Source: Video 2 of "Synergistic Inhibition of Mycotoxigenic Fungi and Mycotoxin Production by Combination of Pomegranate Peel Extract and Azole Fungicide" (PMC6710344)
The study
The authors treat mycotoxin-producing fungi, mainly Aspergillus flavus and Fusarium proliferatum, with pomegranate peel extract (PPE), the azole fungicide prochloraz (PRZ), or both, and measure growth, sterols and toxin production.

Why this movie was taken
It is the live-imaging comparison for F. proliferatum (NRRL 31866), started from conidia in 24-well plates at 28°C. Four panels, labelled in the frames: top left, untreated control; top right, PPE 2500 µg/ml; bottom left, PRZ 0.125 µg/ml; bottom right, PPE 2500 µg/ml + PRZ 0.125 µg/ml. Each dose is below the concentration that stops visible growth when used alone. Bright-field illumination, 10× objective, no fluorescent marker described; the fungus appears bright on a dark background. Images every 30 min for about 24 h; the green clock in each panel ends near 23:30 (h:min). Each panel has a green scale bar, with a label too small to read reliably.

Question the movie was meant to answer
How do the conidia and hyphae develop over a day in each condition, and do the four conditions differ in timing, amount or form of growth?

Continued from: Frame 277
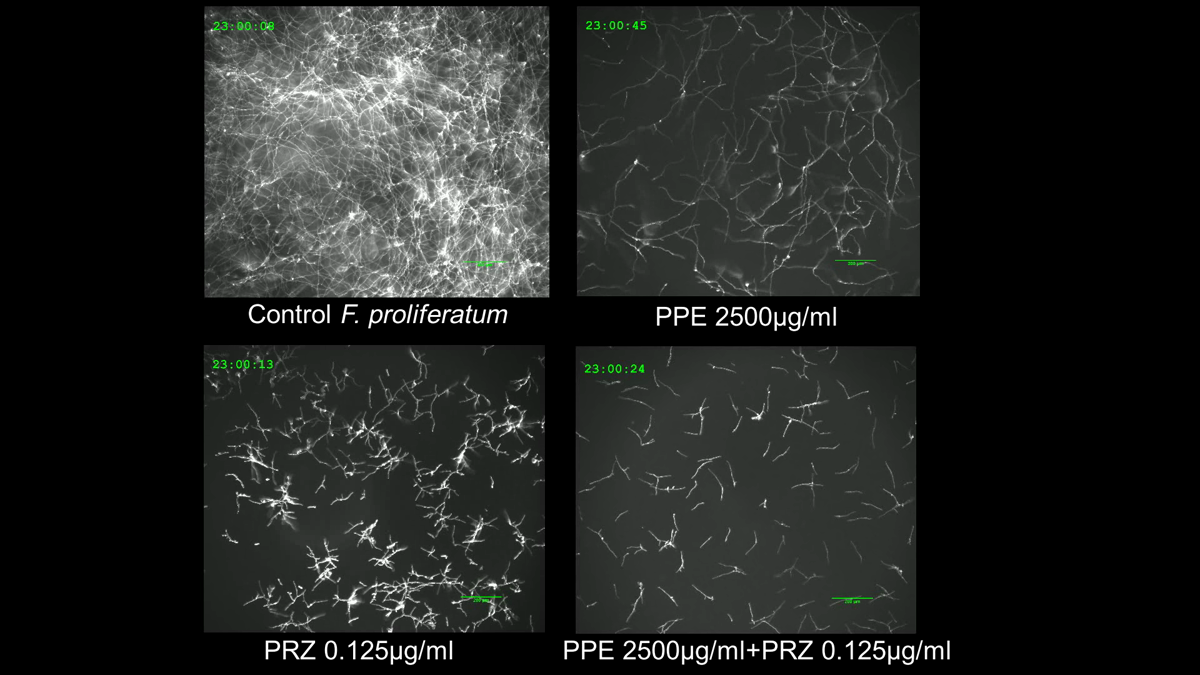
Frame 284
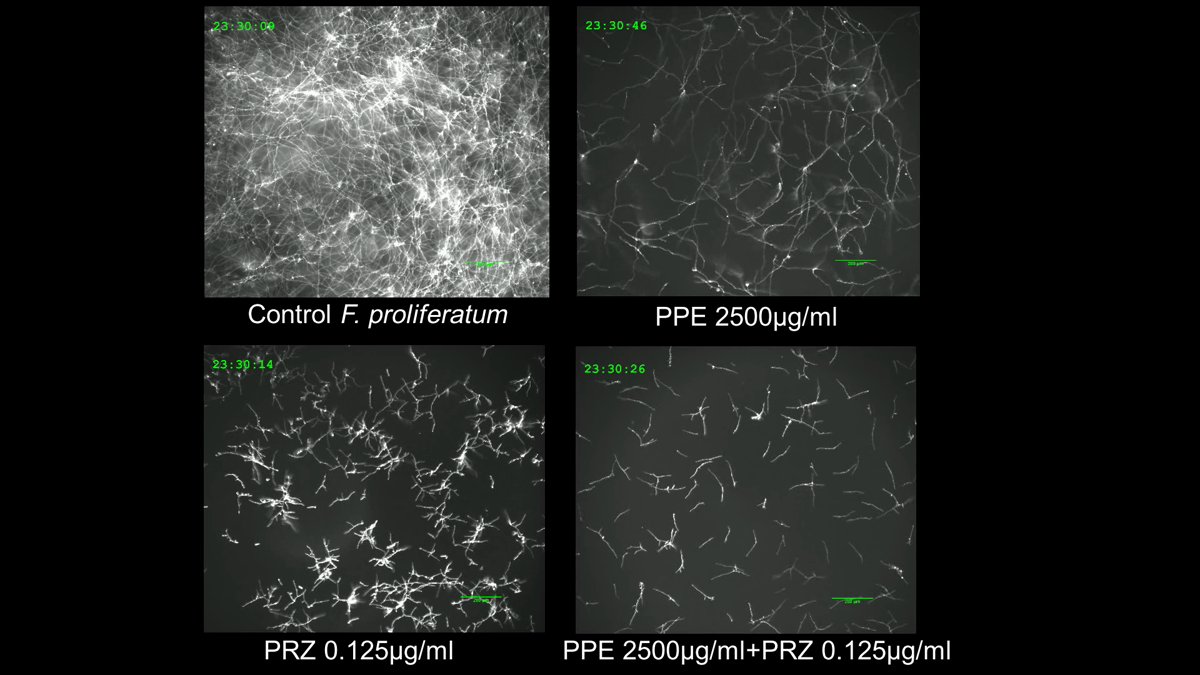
All four populations are still growing through this last half hour, a single imaging step. PPE-treated tips lengthen, and the out-of-focus strands shift or spread, so outgrowth has not plateaued. The untreated mesh becomes brighter by nearly a tenth, which fits added biomass even though individual tips can no longer be followed.

Prochloraz-treated clusters and the germlings under both agents also extend: many arm and thread ends move outward slightly, and total length rises by about 7 to 9% in each treated well. None of these populations has arrested, although several isolated prochloraz rods have not changed for hours.

By the end, PPE has mainly delayed and slowed polar growth, whereas prochloraz has changed its form to many-armed clusters that now partly merge, probably because tips with disturbed sterol supply extend poorly. Together they leave most germlings slender, sparsely branched and unconnected, at about half the hyphal length of either single treatment, with hardly any left ungerminated. The movie supports stronger growth restraint by the pair; it cannot establish synergy, sterol depletion or death.

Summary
*F. proliferatum* conidia build a mycelium by leaving dormancy, fixing a growth site and sending wall and membrane vesicles to a tip; branches multiply the tips. All four populations lacked resolvable outgrowth at 0 h and essentially at 3 h. Untreated conidia emerged by about 6 h, nearly doubled their total length every 90 minutes to 9 h, formed an interconnected-looking mesh by 15 h and a dense mat by about 22 h. PPE-treated conidia mostly stayed rods until about 10 h, then grew slender threads that formed an open, patchy mesh by 22 h; their lag behind the control widened from about 4 hours to about 8, so PPE slows growth as well as delaying it. Prochloraz-treated conidia emerged on the control's schedule but made slower, stouter threads, gained stubby arms by 15 h and became bushy, partly merging clusters by 22 h, with a total hyphal length at least similar to PPE's. This fits CYP51 inhibition limiting the tips, whether by lack of ergosterol or by build-up of its precursors, which is the toxic step in *Aspergillus fumigatus* (PMC11282106); no sterol was visible. Under both agents, nearly all conidia grew out, but at 23:30 they were typically 125 µm long, mostly separate and sparsely branched. PPE probably acts on a broader step, such as metabolism or nutrient use; punicalagin, its main tannin, inhibits *Candida* topoisomerases in vitro (PMC8073005).

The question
Yes: the conditions differ in timing, amount and form. At 9 h, control germlings are threads, prochloraz-treated ones shorter and stouter, and both PPE-containing wells hold mostly rods. At 15 h, only the control is a mesh, while some prochloraz germlings have arms. At 22:00 and 23:30, the control is a dense mat, PPE an open mesh, prochloraz short-armed clusters, and the combination separate germlings with about half the hyphal length of either single treatment. In the last three hours all three treated populations still grow at a similar relative rate, roughly 70% in total length, so the combination ends smallest because it started late and grew slowly earlier. The movie answers this clearly in kind but only partly in amount: one field per condition is shown, and out-of-focus hyphae hide biomass, most of all in the control and PPE. It cannot show synergy, mechanism or death.

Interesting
First, prochloraz-treated germlings make as much hypha as PPE-treated ones but arrange it differently: more tips, each slower (about 18 against 27 µm per hour late on). This suggests weakened apical dominance. The form is clear; the cause is a guess. Tracking labelled vesicles or polarity proteins, and adding usable sterol, would test it.

Second, germlings under both agents are slender and sparsely branched. At matched total length they fork about as often as younger PPE germlings and well below prochloraz germlings, so small size alone does not explain it; PPE may suppress or postpone the extra branching. Crossings can count as forks, so this is moderate evidence. Imaging for longer, and at a range of doses, would show whether bushiness comes later.

Third, about five isolated rods under prochloraz lengthen little and then stay at roughly 13 to 23 µm for hours, beside bushy neighbours, whereas almost all germlings under both agents keep growing. This could reflect unequal sensitivity, early arrest or poor spores; with so few rods, whether the wells truly differ is uncertain. Viability dyes, drug washout and replicate single-spore tracking would distinguish them.

